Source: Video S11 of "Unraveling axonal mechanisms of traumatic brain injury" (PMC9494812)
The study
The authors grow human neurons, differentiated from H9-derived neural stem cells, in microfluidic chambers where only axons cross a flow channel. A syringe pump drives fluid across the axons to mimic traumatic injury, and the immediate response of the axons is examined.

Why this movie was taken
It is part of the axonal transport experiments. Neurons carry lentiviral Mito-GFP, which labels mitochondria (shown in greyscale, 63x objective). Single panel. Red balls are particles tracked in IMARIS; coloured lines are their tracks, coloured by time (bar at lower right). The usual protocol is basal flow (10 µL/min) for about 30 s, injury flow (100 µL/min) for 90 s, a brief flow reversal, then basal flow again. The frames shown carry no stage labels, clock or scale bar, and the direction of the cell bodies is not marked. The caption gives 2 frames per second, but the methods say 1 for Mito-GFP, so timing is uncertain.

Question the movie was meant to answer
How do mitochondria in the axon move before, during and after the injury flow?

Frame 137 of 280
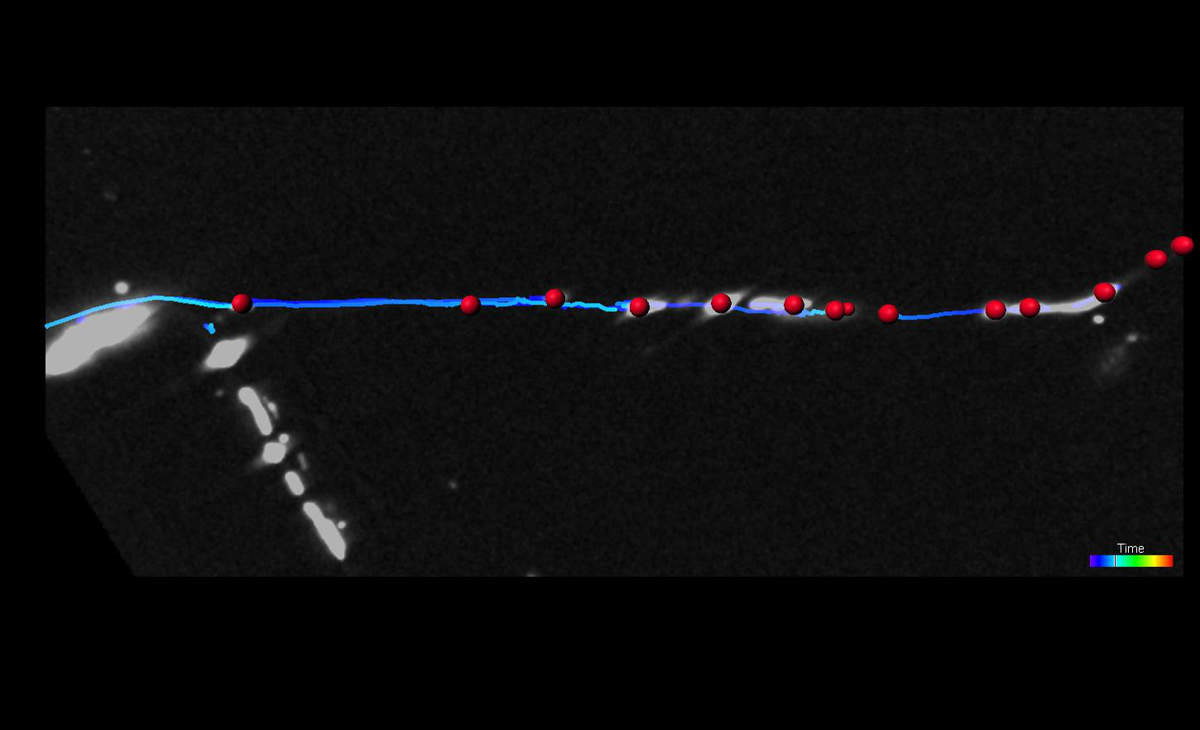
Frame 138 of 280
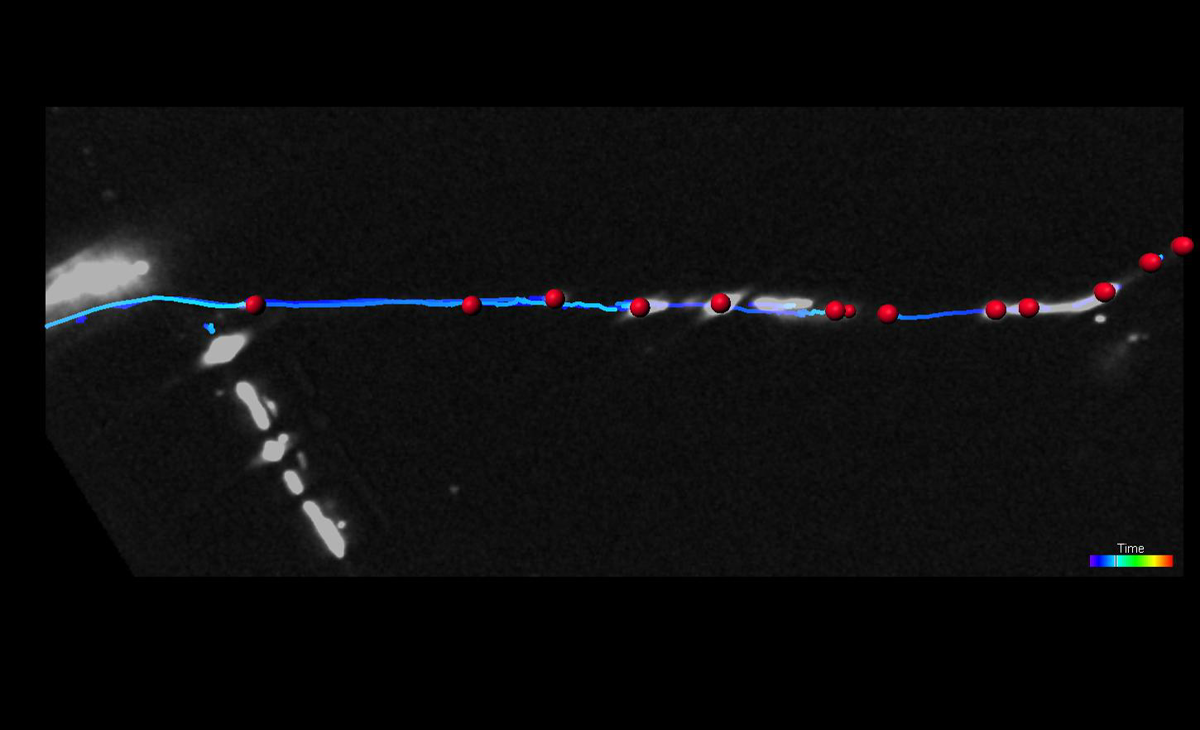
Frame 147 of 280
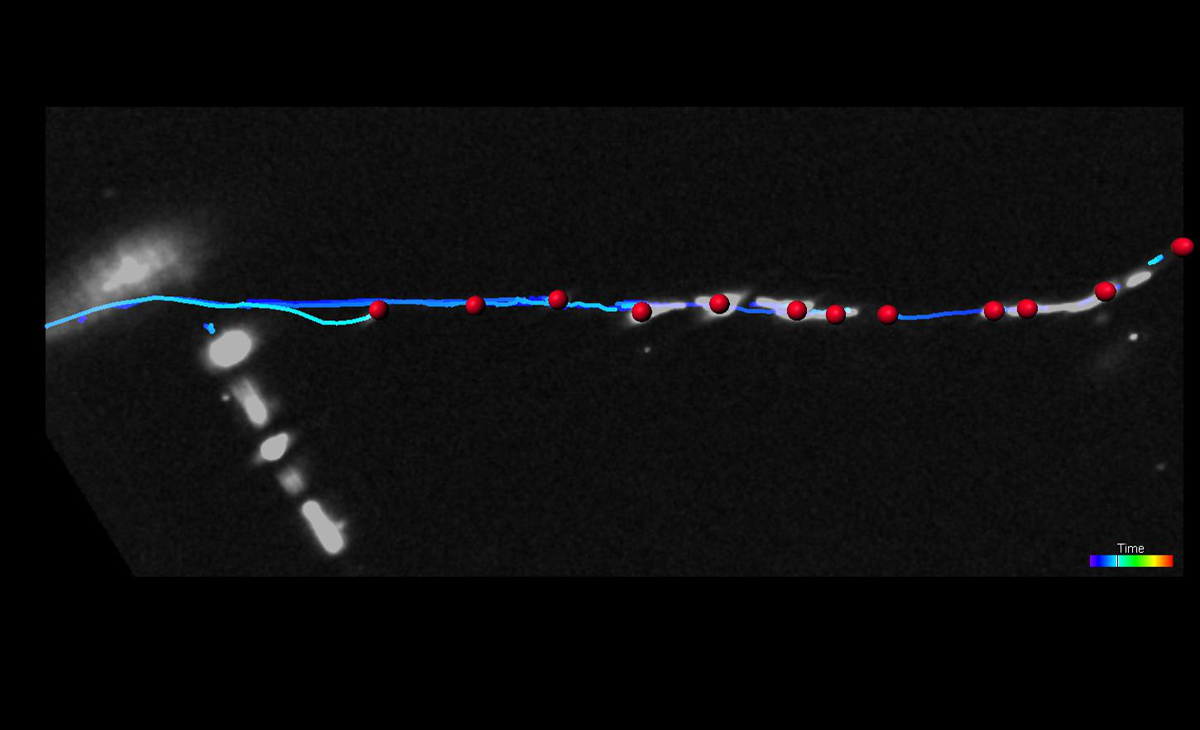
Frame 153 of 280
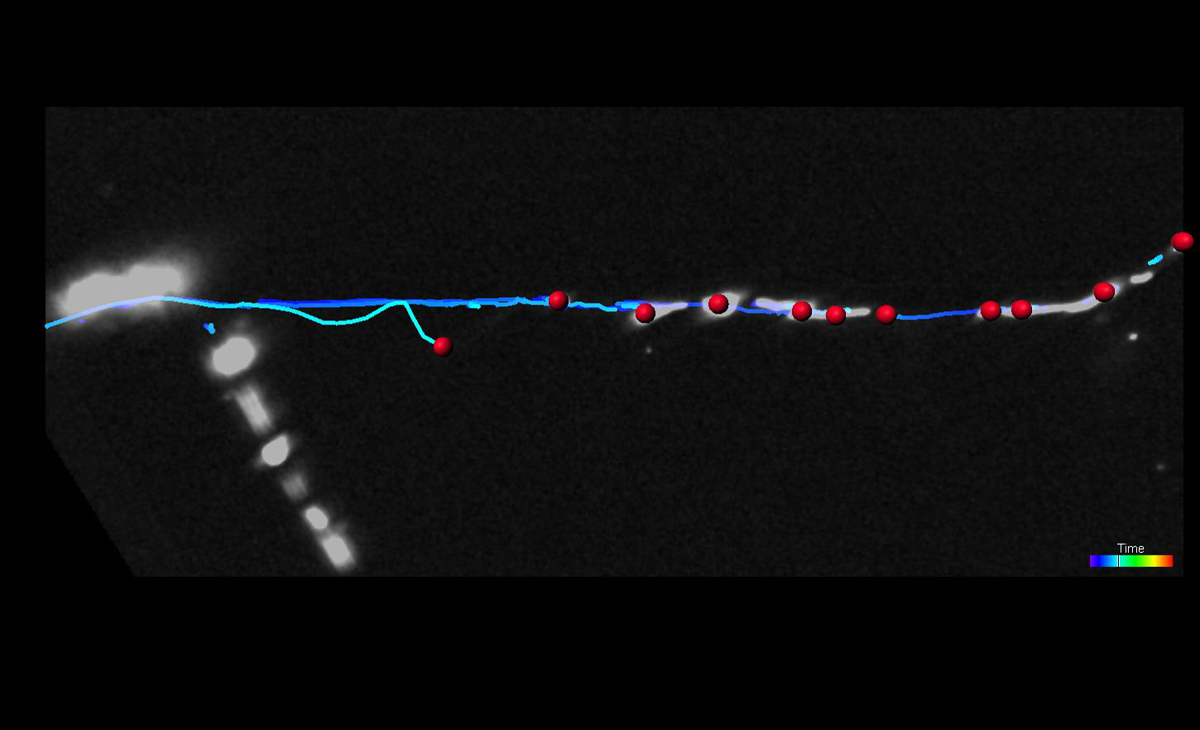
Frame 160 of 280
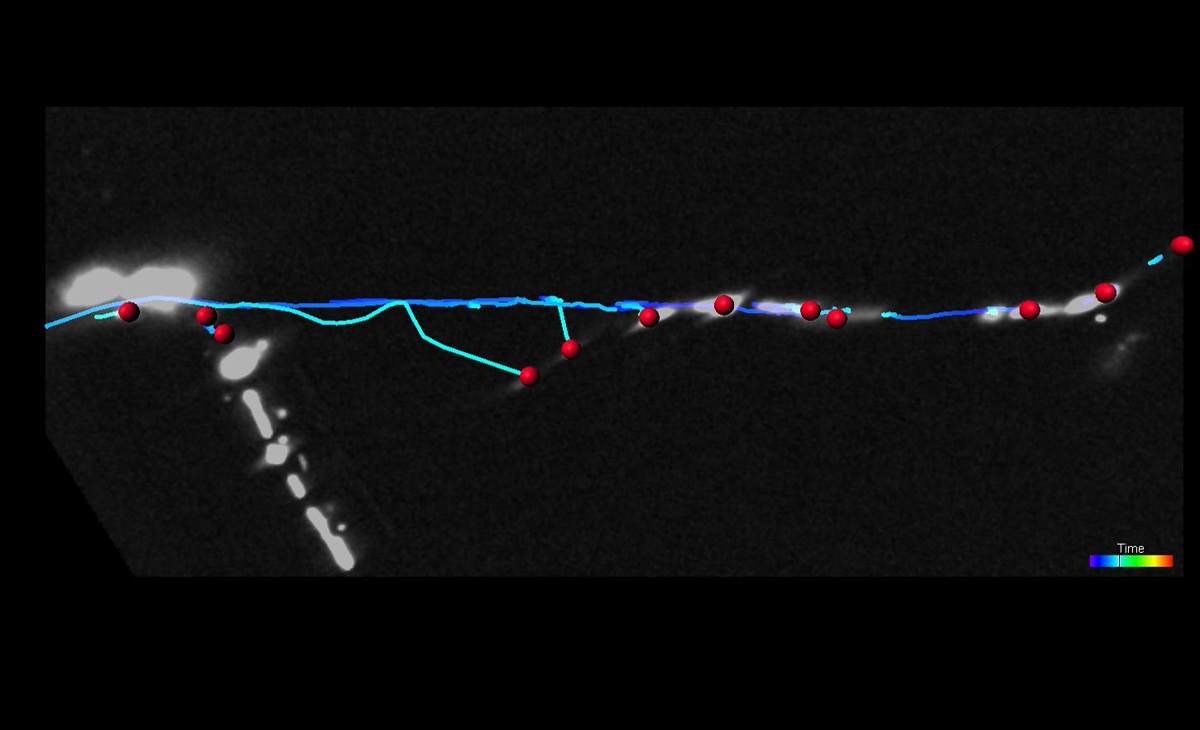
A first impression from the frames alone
The axon seems to yield in steps, from the thick neurite toward the central cluster, like peeling from successive attachments. Seen: the thick neurite swings at 138. By 144–147 the leading mitochondrion's path bows just beyond it, while both stationary mitochondria still sit on the old line and the path returns to that line near the first one. The first stationary mitochondrion is lost at about 152–153 as the leader veers away, and the second has jumped crosswise by 160. The central cluster holds. Inference: the bow spreads as attachments fail one after another, instead of the whole span bending at once. This would concentrate strain at a moving front. Alternatives are a bend in an already free span, defocus of the first stationary mitochondrion, or an interpolated or mislinked track.

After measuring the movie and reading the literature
Flow bends an axon progressively, not all together
In one human axon pushed sideways by fluid, the bent stretch grew from one end, hesitated, then ran along the axon within about four frames to a cluster of mitochondria, as if the axon were being peeled from whatever held it.

In this preparation flow pushes sideways on axons crossing a channel. The question was whether one axon yielded all at once or in sequence between frames 138 and 160. What held the axon cannot be tested: there is no adhesion label, membrane label or flow log for this clip.

The track overlay is a poor witness. It hides the old line, and the leader's path at 154-158 is interpolated. But the shaft carries faint fluorescence, and with coloured pixels masked it gives an independent reading. A shallow bow near the thick neurite is probable at 136-137 (about 3 SD above its own earlier level), before that neurite jumps 56 pixels at 138, so the jump is not shown to be the trigger. The bow's right edge is near x=370-380 at 142-143. At 148-150 the leader, travelling along the axon, is back on the old line at x=386-402, so the bow still ends there. Then the junction runs right: about 490 at frame 152, 525 at 153, 610 at 154, stopping beside the cluster.

The strongest test is the second stationary mitochondrion. If the span simply pivoted at the cluster, it should have moved about 10 pixels at 152-153. It moved less than one, then jumped 34 at 154. So this span (one axon, one event) did not bend together. The observation is real, with corrected timing.

The natural reading is progressive release of a held axon. Support from five other movies is limited: one clear lag-then-release (GFP), one with tether-like strands but no measured order (membrane), two unresolved, and one mixed. In that mixed synaptophysin movie the left part goes first, but the measured span then moves together, which speaks partly against a travelling front. The GFP release also ends as a whole-line drop. A fast-travelling junction was measured only in the main movie.

The stronger claim, discrete attachments failing one by one, rests on one pause and one stop. Unzipping from an unlabelled neurite is not excluded. Strain was not measured.

The source paper plots what appears to be this track in Fig. 7G and mentions bending axons, but the passages I read do not discuss order of release. The nearest paper I opened, an AFM study, already says neurites hold at few points and detach under lateral force; it cites a forced-peeling study I did not open. This is therefore a single flow-driven case of a known kind. Its practical point, an inference, is that an axon's load in such chambers may depend on when local holdings let go, not only on the pump. A membrane label with adhesion imaging during logged, faster recording would settle it.

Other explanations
Whole free span bending at once: contradicted here by the second mitochondrion (under 1 px against about 10 px predicted at 152-153). About 5% for this axon. The late stages of S10 and S5 do look like this.
Unzipping from a parallel unlabelled neurite: same geometry, not excluded. No second fluorescent shaft remains on the old line after the tracks expire, but an unlabelled one is invisible. About 15%.
Uneven or ramped flow, or a sheltered segment, without adhesive failure: about 5-7%, not testable without a flow map.
Tracking artefact: true for the leader's line at 154-158, but the haze shows the progression independently. Under 5%.
Defocus alone: cannot give a 34 px lateral shift of a fluorescent spot. Under 5%.
Leader on a separate crossing neurite: unlikely, one continuous shaft joins leader, second mitochondrion and cluster in 159-164.

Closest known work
Nearest opened: PMC13342227 (passages by keyword; Sci Rep 2026), lateral detachment of neurites by AFM; says neurites have few attachment points and hang loosely between them. Same: discrete holding, sideways detachment. Differs: AFM tip, spiral ganglion neurites, no flow, no junction followed along a shaft. What is left as new: watching the released stretch lengthen along one axon under flow.
PMC7175417 (Liu et al. 2020, forced peeling of neurons): NOT opened, seen only in the reference list; by title the closest precedent, and it may cover the peeling idea.
PMC5478281 (not opened, search opening only): axon zippering and unzippering; same moving junction, but axon-axon and no flow.
PMC4222451 (not opened): tape-peeling theory.

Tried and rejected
Leader track at 154-158 as a displacement probe (interpolated). First stationary ball as evidence (no visible fluorescence). Thick-neurite swing at 138 as the trigger (creep and a probable small bow precede it). Haze at x=370 in 146-149 as proof of the pause (contaminated by the leader's body). Stage timing from the time bar (crop missed it). Ridge values at y=312 (search edge). A check ran out of memory and was redone in a check.

